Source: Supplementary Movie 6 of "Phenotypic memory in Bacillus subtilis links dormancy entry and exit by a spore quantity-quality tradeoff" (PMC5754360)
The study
The authors follow single bacteria by time-lapse microscopy on agarose pads, first under starvation and then after nutrients are returned, to ask whether a cell's history and its spore's later behaviour are related. One protein they examine is alanine dehydrogenase (Ald), an enzyme that converts alanine to pyruvate.

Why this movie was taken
To follow Ald protein in individual cells and spores. The strain (BIB1423) expresses an Ald-mCherry fusion from the ald promoter. Red is Ald-mCherry fluorescence; grey is bright-field, in which dormant spores are refractile. The paper scores a spore as germinated when its refractivity drops substantially, and as grown out when it is visibly cracked open. Cells were moved from rich medium to a starvation (sporulation medium) pad; L-alanine was added after about 90 h. Single field, 40x air objective with 1.6x auxiliary lens, normally one frame per 20 min. The printed clock runs from 02:40 to 99:20 h. Scale not known.

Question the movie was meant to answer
How does the Ald-mCherry signal compare between cells and over time during starvation and after alanine is added, and how does each spore respond to alanine?

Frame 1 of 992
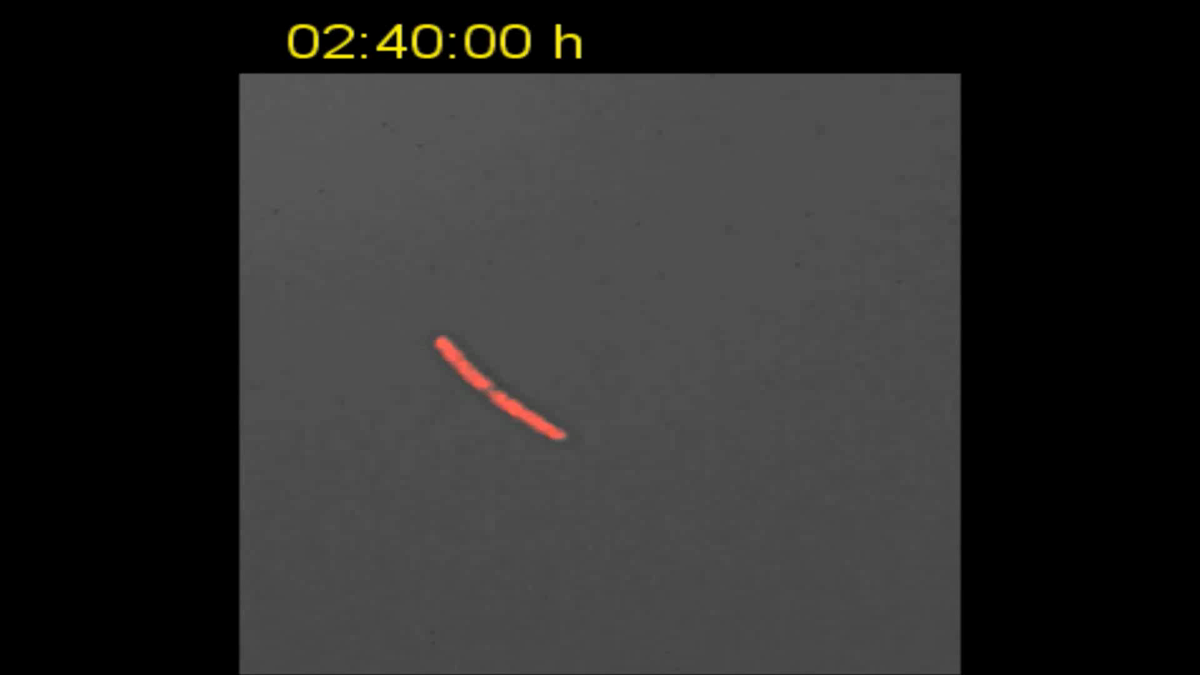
This founder lineage of Bacillus subtilis is still vegetative at 02:40 h: a short, gently curved chain of rods, parted by a clear division site near the middle and perhaps by fainter septa within each half, with no refractile spore. Ald-mCherry fills the cells along their length, as expected for a soluble cytoplasmic enzyme, so the ald promoter has been active, probably since growth in rich medium, where amino acids are plentiful. Both halves look similarly bright, though the flat, strong signal could hide modest differences.

Ald deaminates alanine to pyruvate, letting cells feed on it as carbon and nitrogen. Starvation, in other work, drives some cells through the Spo0A pathway: an asymmetric septum forms, the mother cell engulfs the forespore, coats it, then lyses to release a dormant spore. The spore can inherit only the proteins present in, or made by, the forespore. L-alanine later acts twice: germinant receptors in the spore's inner membrane sense it, triggering loss of dipicolinic acid and rehydration, and Ald can then metabolise it to support outgrowth.

The experiment therefore asks how much Ald each descendant keeps through starvation, and whether spores carrying more of it respond differently to alanine. This frame supplies the common starting point.

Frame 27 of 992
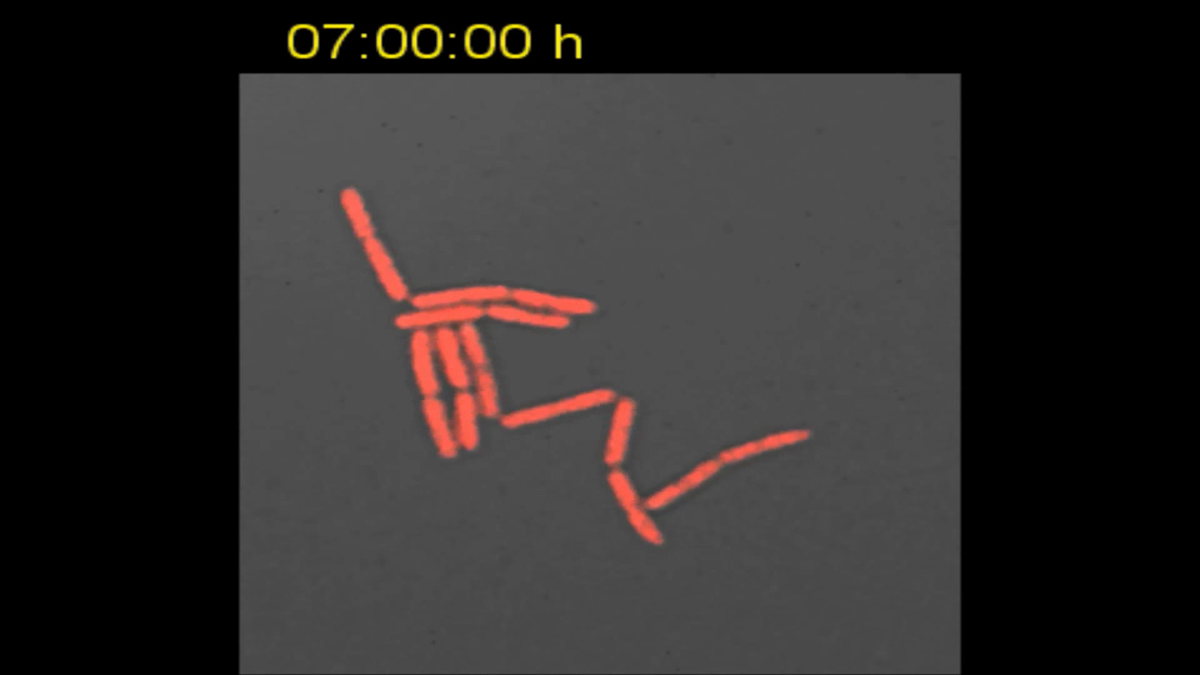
Although on the starvation pad, the lineage is still growing and dividing, probably on carried-over nutrients and the pad's limited supply. Total cell length rises roughly eightfold in 4 h 20 min, slowly at first, then doubling about every 75–80 min. New septa cut the chain into well over a dozen segments. Cells hinge at completed division sites and some come to lie side by side, probably because partly separated sisters keep pushing as they elongate. No refractile spore is present.

Ald-mCherry does not hold steady. It falls by about 04:00–04:40, more in the descendants of one founder half than the other, then recovers by 05:20 and is strong nearly everywhere at 07:00. Growth probably diluted the fusion faster than it was made until ald expression rose again, perhaps as cells sensed alanine. Defocus could add to the dip, but would less easily explain neighbours differing. The two halves were therefore probably not as equal as they first looked. Near-saturated signal now limits ranking of cells.

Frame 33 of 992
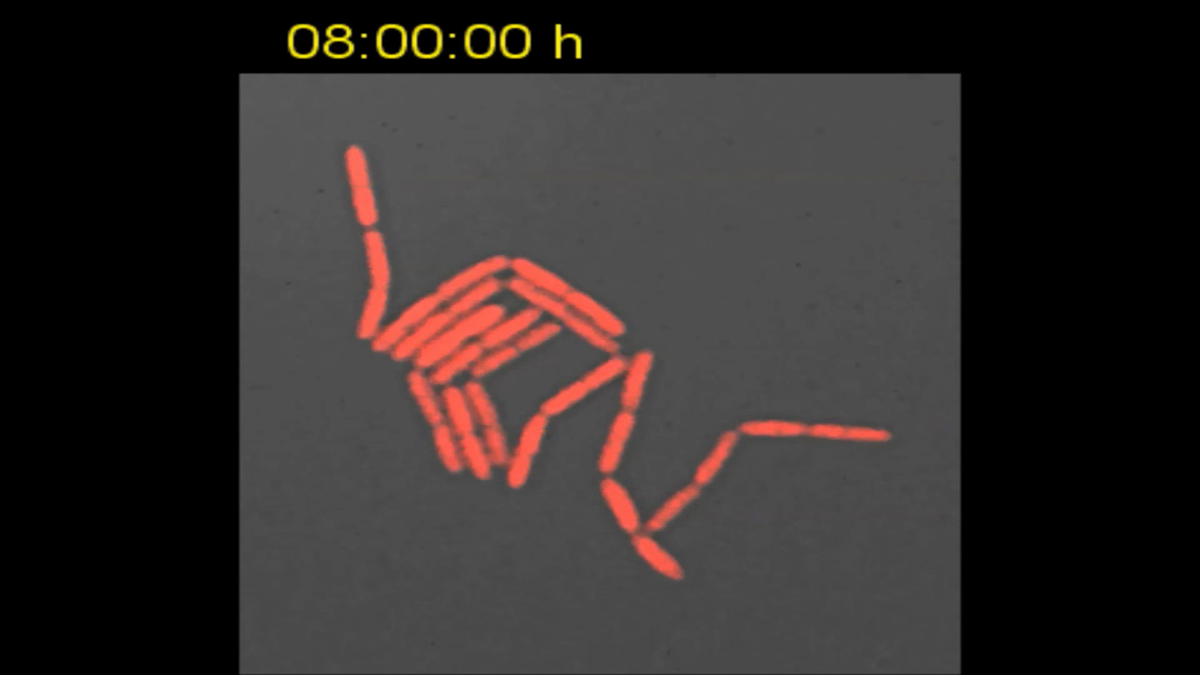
The lineage is still in vegetative growth. Total cell length rises about 1.6-fold in this hour, a doubling time of roughly 85–90 min, which is at most slightly slower than before. Starvation is therefore not yet limiting, and no refractile spore is visible, although strong Ald-mCherry would hide early polar septa in bright field.

Growth now makes the chains buckle. The columns beneath the upper chains first bow, then by 07:40 fold sharply at the junctions between cells, swinging their upper cells almost parallel to the arched chains above. The bends fall mainly at division sites, so partly split septal wall probably acts as a flexible hinge while the rods stay stiff.

Ald-mCherry remains high in every cell despite this dilution, so synthesis must be continuing at nearly the pace of growth. A few cells in the innermost column and the far outer chain look slightly dimmer, but focus and near-saturation make that ranking uncertain.

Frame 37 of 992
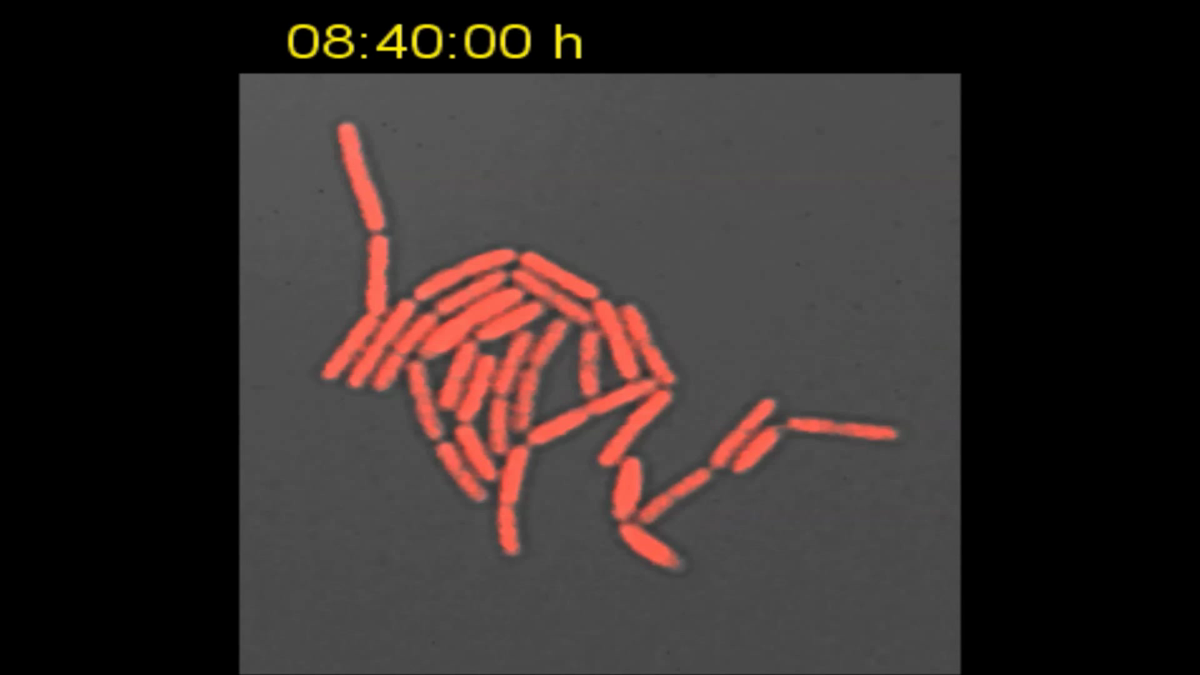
The lineage is still growing vegetatively, but probably a little more slowly: total cell length rises about 1.3-fold in 40 minutes, a doubling time near 105 min. Cells also look broader, so total growth may have slowed less, although overlapping cells make the estimate rough. No refractile spore is visible.

Cells are separating at more division sites and packing into rafts. The folded columns open into upright rows beneath the arch by 08:20. By 08:40 both ends of the arch hinge downward, and two cells in the outer chain slide past their broken junction to lie side by side. Wall-cutting autolysins probably open each septum unevenly, leaving a hinge that elongation then folds or snaps.

Ald-mCherry stays strong almost everywhere, so ald expression continues. Of the two plump cells at the chain bend, the upper keeps a solid signal, but the outer pole of the lower one fades to a small pale tip by 08:40, the first sign that Ald is unevenly spread within a cell. A polar septum, a tilted pole or local damage could each look like this. The adjoining chain and inner rows are thinner and patchier, hinting at real differences in Ald between cells, though near-saturation and focus prevent firm ranking.

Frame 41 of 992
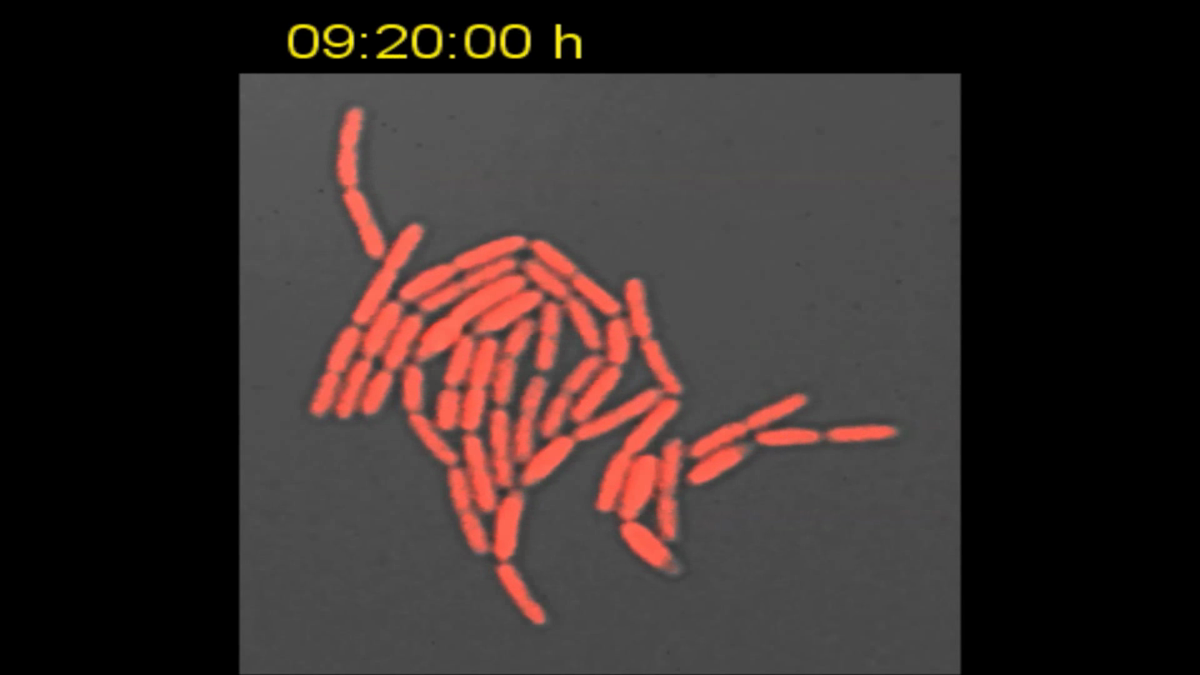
The lineage is splitting into cells that keep growing and a few that may have entered sporulation. Slender cells still elongate about 1.25 to 1.45-fold in 40 minutes and divide, including those of the arch and free chains. Several plump cells lengthen only about 5 to 15% and do not split visibly, so the slowdown is uneven rather than shared.

The lower plump cell at the chain bend keeps its pale tip with little Ald-mCherry, now more distinct. Another plump cell in the outer raft gains a similar tip by 09:20. These may be forespores forming behind polar septa, but bright field shows no septum or refractile spore, and a tilted or damaged pole could look similar; a pale tip alone does not show that a cell is committed.

Growth elsewhere snaps chains: by 09:20 the outermost chain slides past its broken junction, and a cell swings in beside the plump pair.

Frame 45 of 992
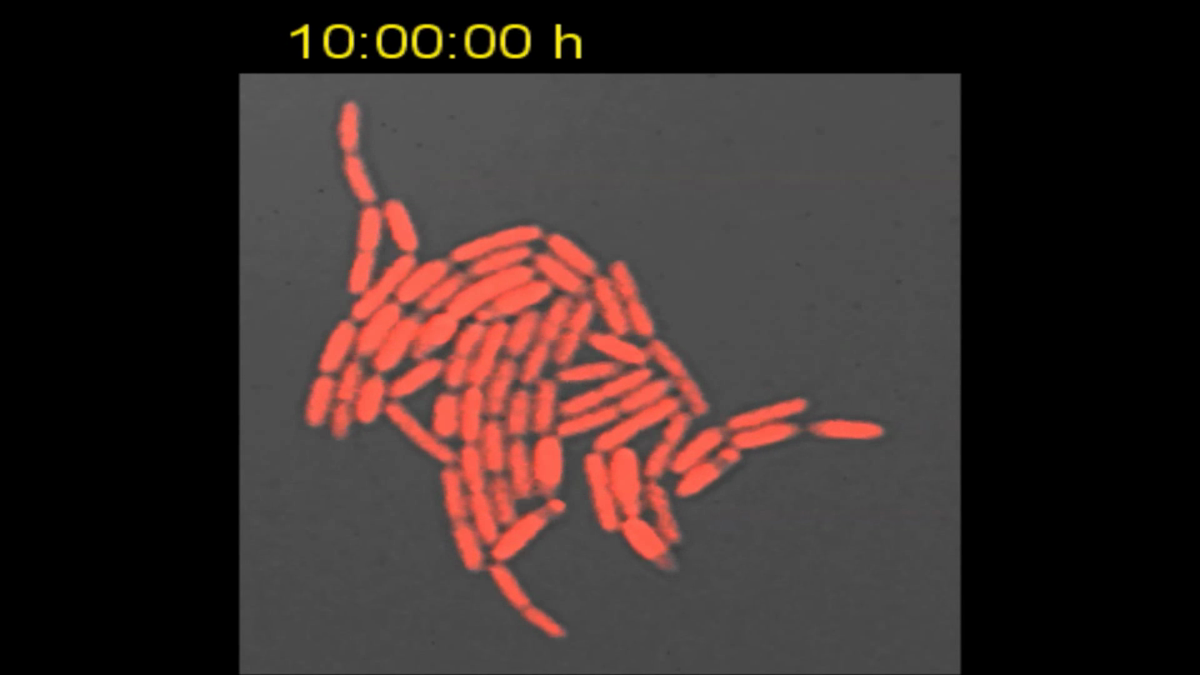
Probable sporulation is advancing in a few plump cells while slender relatives keep dividing. The outer-raft cell's pale tip contains beads of signal by 09:40 and a small Ald-mCherry-bearing compartment by 10:00, set off from the larger cell by a dim gap. A plump cell at the colony's lower edge follows a similar course, pale-tipped at 09:40 and brightly capped at 10:00. These are probably forespores that contain or are making Ald; tilting into focus, or an ordinary very polar division, could look alike. The chain-bend cell does not follow: its tip stays pale, so it may be doing something different. No mature refractile spore is evident.

Elsewhere, rods in the upper-left raft and free chains divide, and one daughter swings against the neighbouring chain. Inner-right rods fold into a stacked fan, showing that elongation still drives packing. By contrast, the outermost cell of the side chain barely lengthens, suggesting that growth arrest is spreading cell by cell. Ald-mCherry remains strong, but near-saturation still prevents firm ranking.

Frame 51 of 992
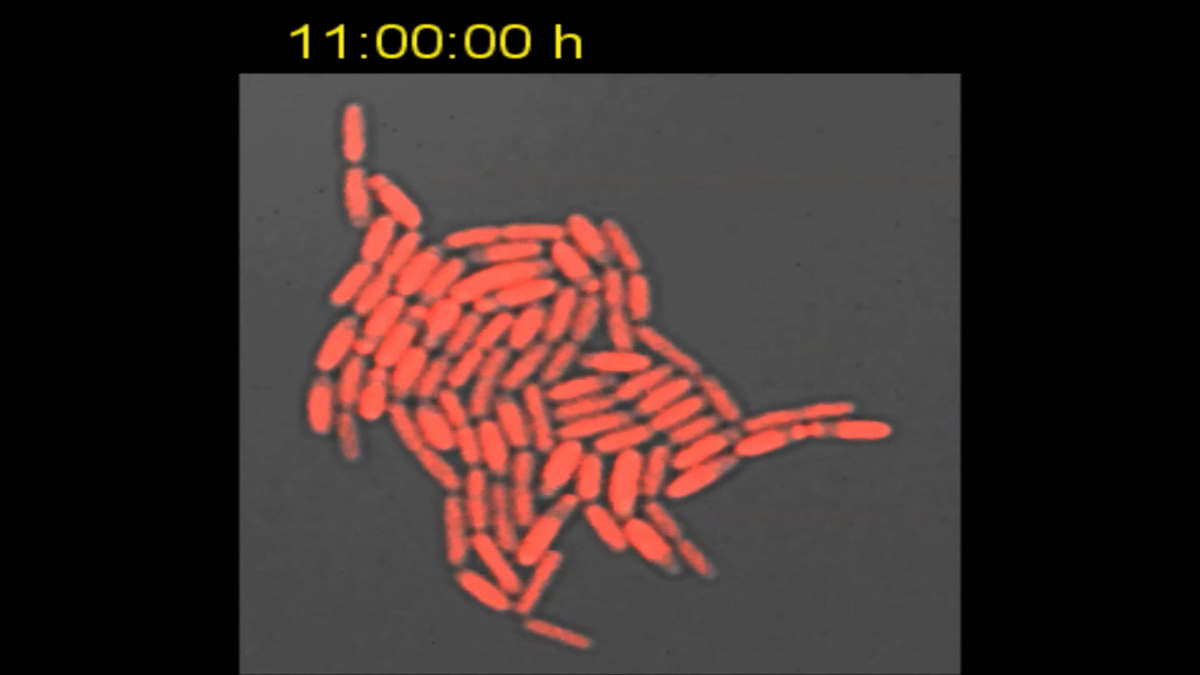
Probable sporulation is spreading through the plump cells, while the remaining growth is uneven. At the junction in the side chain, the outermost cell, which had nearly stopped lengthening, gains a small Ald-mCherry-bearing compartment by 10:40. By 11:00 a second lies beside it, apparently at its neighbour's facing pole. Similar polar beads appear beneath the arch by 10:20, and later in the left raft and the upper-right bend. Asymmetric division could trap Ald this way, although no septum or refractile spore is visible.

Signal in these compartments is not necessarily stable. The bright caps of the outer-raft and lower-edge cells fade into pale tips by 11:00, so my reading of them as Ald-containing forespores is less secure. Dilution, protein loss or tilting out of focus could explain this.

Slender cells still divide, including the top arch cell, and snap the lower chain. Many now look dimmer and patchier than plump cells, perhaps because continued growth dilutes Ald, though their thinness may contribute.

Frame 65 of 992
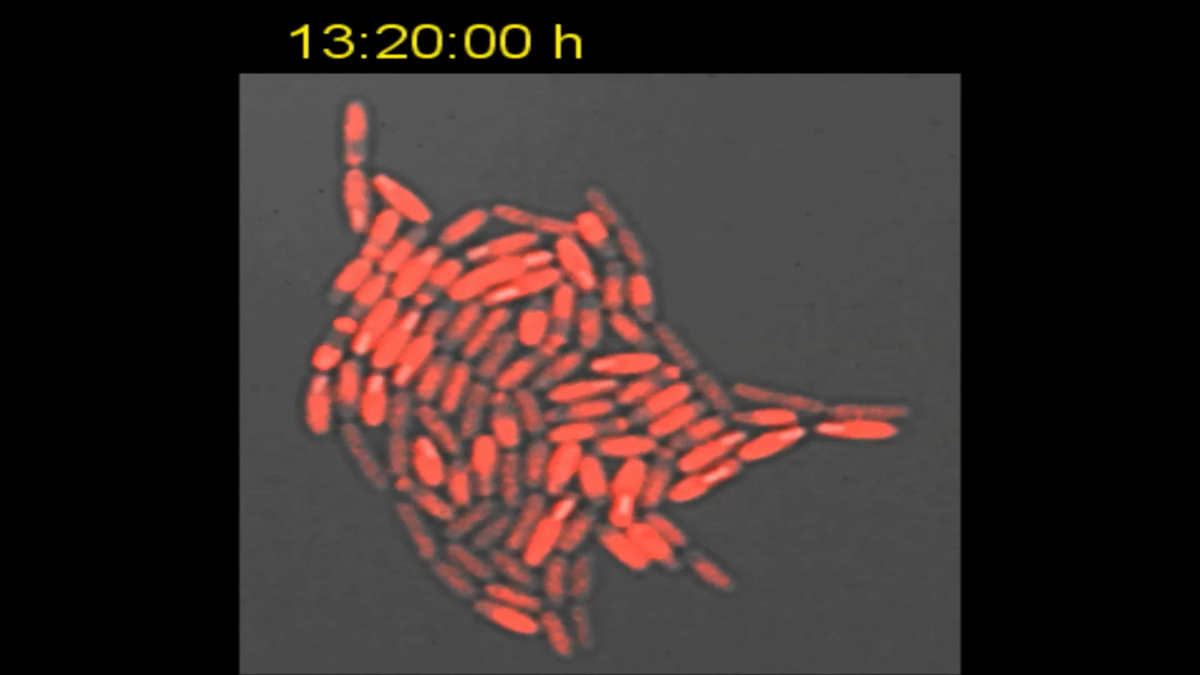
The first forespores are now maturing. Before any becomes refractile, the faded tips of the outer-raft and lower-edge cells and the side-chain pair fill again with Ald-mCherry, between about 11:20 and 12:00, perhaps as the engulfing mother cell wraps its cytoplasm around the forespore. A pole then brightens faintly in three plump cells at about the same time, one at the lower edge, one at the chain bend and one beneath the arch, from about 11:20, clearly by 12:00. Left-raft, arch and side-chain cells follow within the hour, and the paired facing compartments seen at 11:00 have become refractile ends. About 18 cells show one by 13:20. This supports reading those compartments as forespores, but the long-standing pale tip of the other chain-bend cell has not become refractile. Refractility probably reflects dehydration, dipicolinic acid loading and cortex and coat building. The spores still sit inside intact mother cells, and their brightness cannot be read as extra Ald.

Slender relatives diverge: the lower columns divide into shorter rods by 12:40, then barely grow, suggesting nutrients are running out. Their Ald-mCherry becomes dim and patchy, apparently more than this limited growth alone would dilute it, so synthesis has probably dropped, perhaps with some protein loss. Plump sporulating cells stay near saturation, so earlier growth arrest may preserve their Ald, or they may keep making it.

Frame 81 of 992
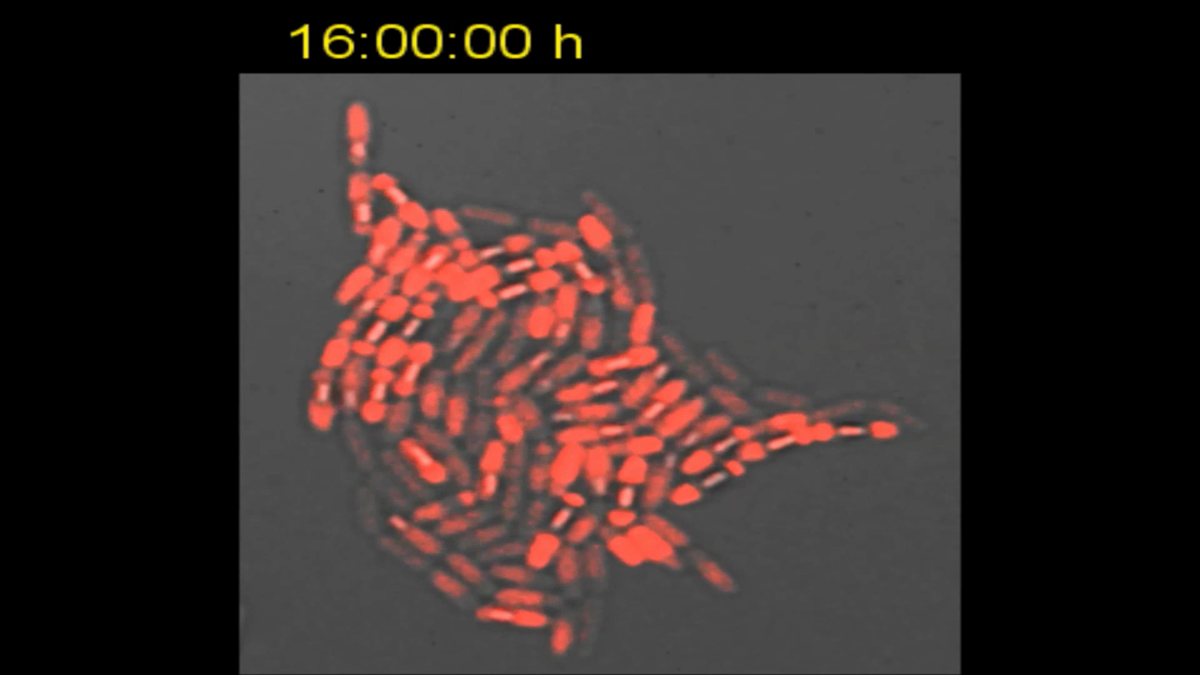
Sporulation has become the dominant fate of the Ald-rich cells. Forespores already refractile at the chain bend, arch, left raft and side chain grow brighter, and new ones appear, most of them in the stacked fan on the inner right, roughly doubling the count to about 34 and fastest after 14:40. Many sporulating cells now look like rods between two Ald-mCherry-rich lobes, a large one and a small polar cap, a form that appears first at the chain bend by 14:00. Having engulfed the forespore, the mother cell probably has its cytoplasm squeezed to either side. Because these lobes stay bright, most such mother cells have probably not lysed. The spores look paler than their lobes, but their refractivity prevents a fair comparison of Ald content.

Fate does not follow Ald strictly: several thin, dimmer cells in the central rows and along the lower-left edge also gain refractile ends, later than many plump cells, so the eventual spores may differ in inherited Ald. Other slender cells barely elongate yet keep fading, some to faint outlines, especially in the outer right chain. With little growth to dilute Ald, degradation or leakage could explain this, though bright field is not sharply focused here.

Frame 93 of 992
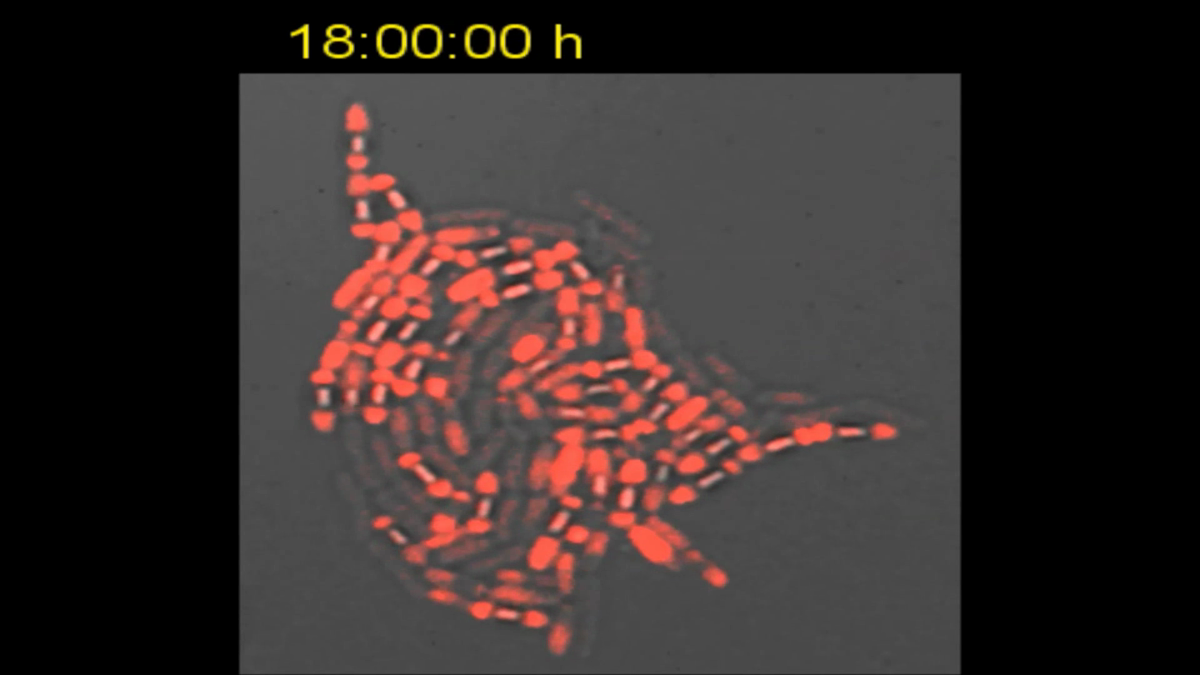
Sporulation and cell loss now proceed side by side. More forespores become refractile in cells that lagged: the outermost cell of the upper-left free chain, several inner right rows and lower-left rods, including slender ones. Their Ald-mCherry withdraws into lobes at either end, probably as the maturing spore fills the middle of its mother cell. These lobes stay bright, so most mother cells still appear intact.

Some plump, Ald-rich cells without an obvious spore instead disappear. One at the upper-right bend vanishes between 16:20 and 16:40, one of the clump beneath the arch by 17:20, and one of the lower-edge pair by 17:40; its pale-tipped neighbour from the chain bend remains. Loss within a frame or so suggests lysis and leakage rather than gradual degradation, although slipping out of focus is possible. High Ald therefore does not guarantee sporulation, which qualifies my earlier link.

Slender non-sporulating cells in the central whorl lose Ald-mCherry more slowly, over hours rather than one frame. Bright field is too soft here to tell whether their walls are still standing, so this is a loss of Ald and not yet evidence of death.

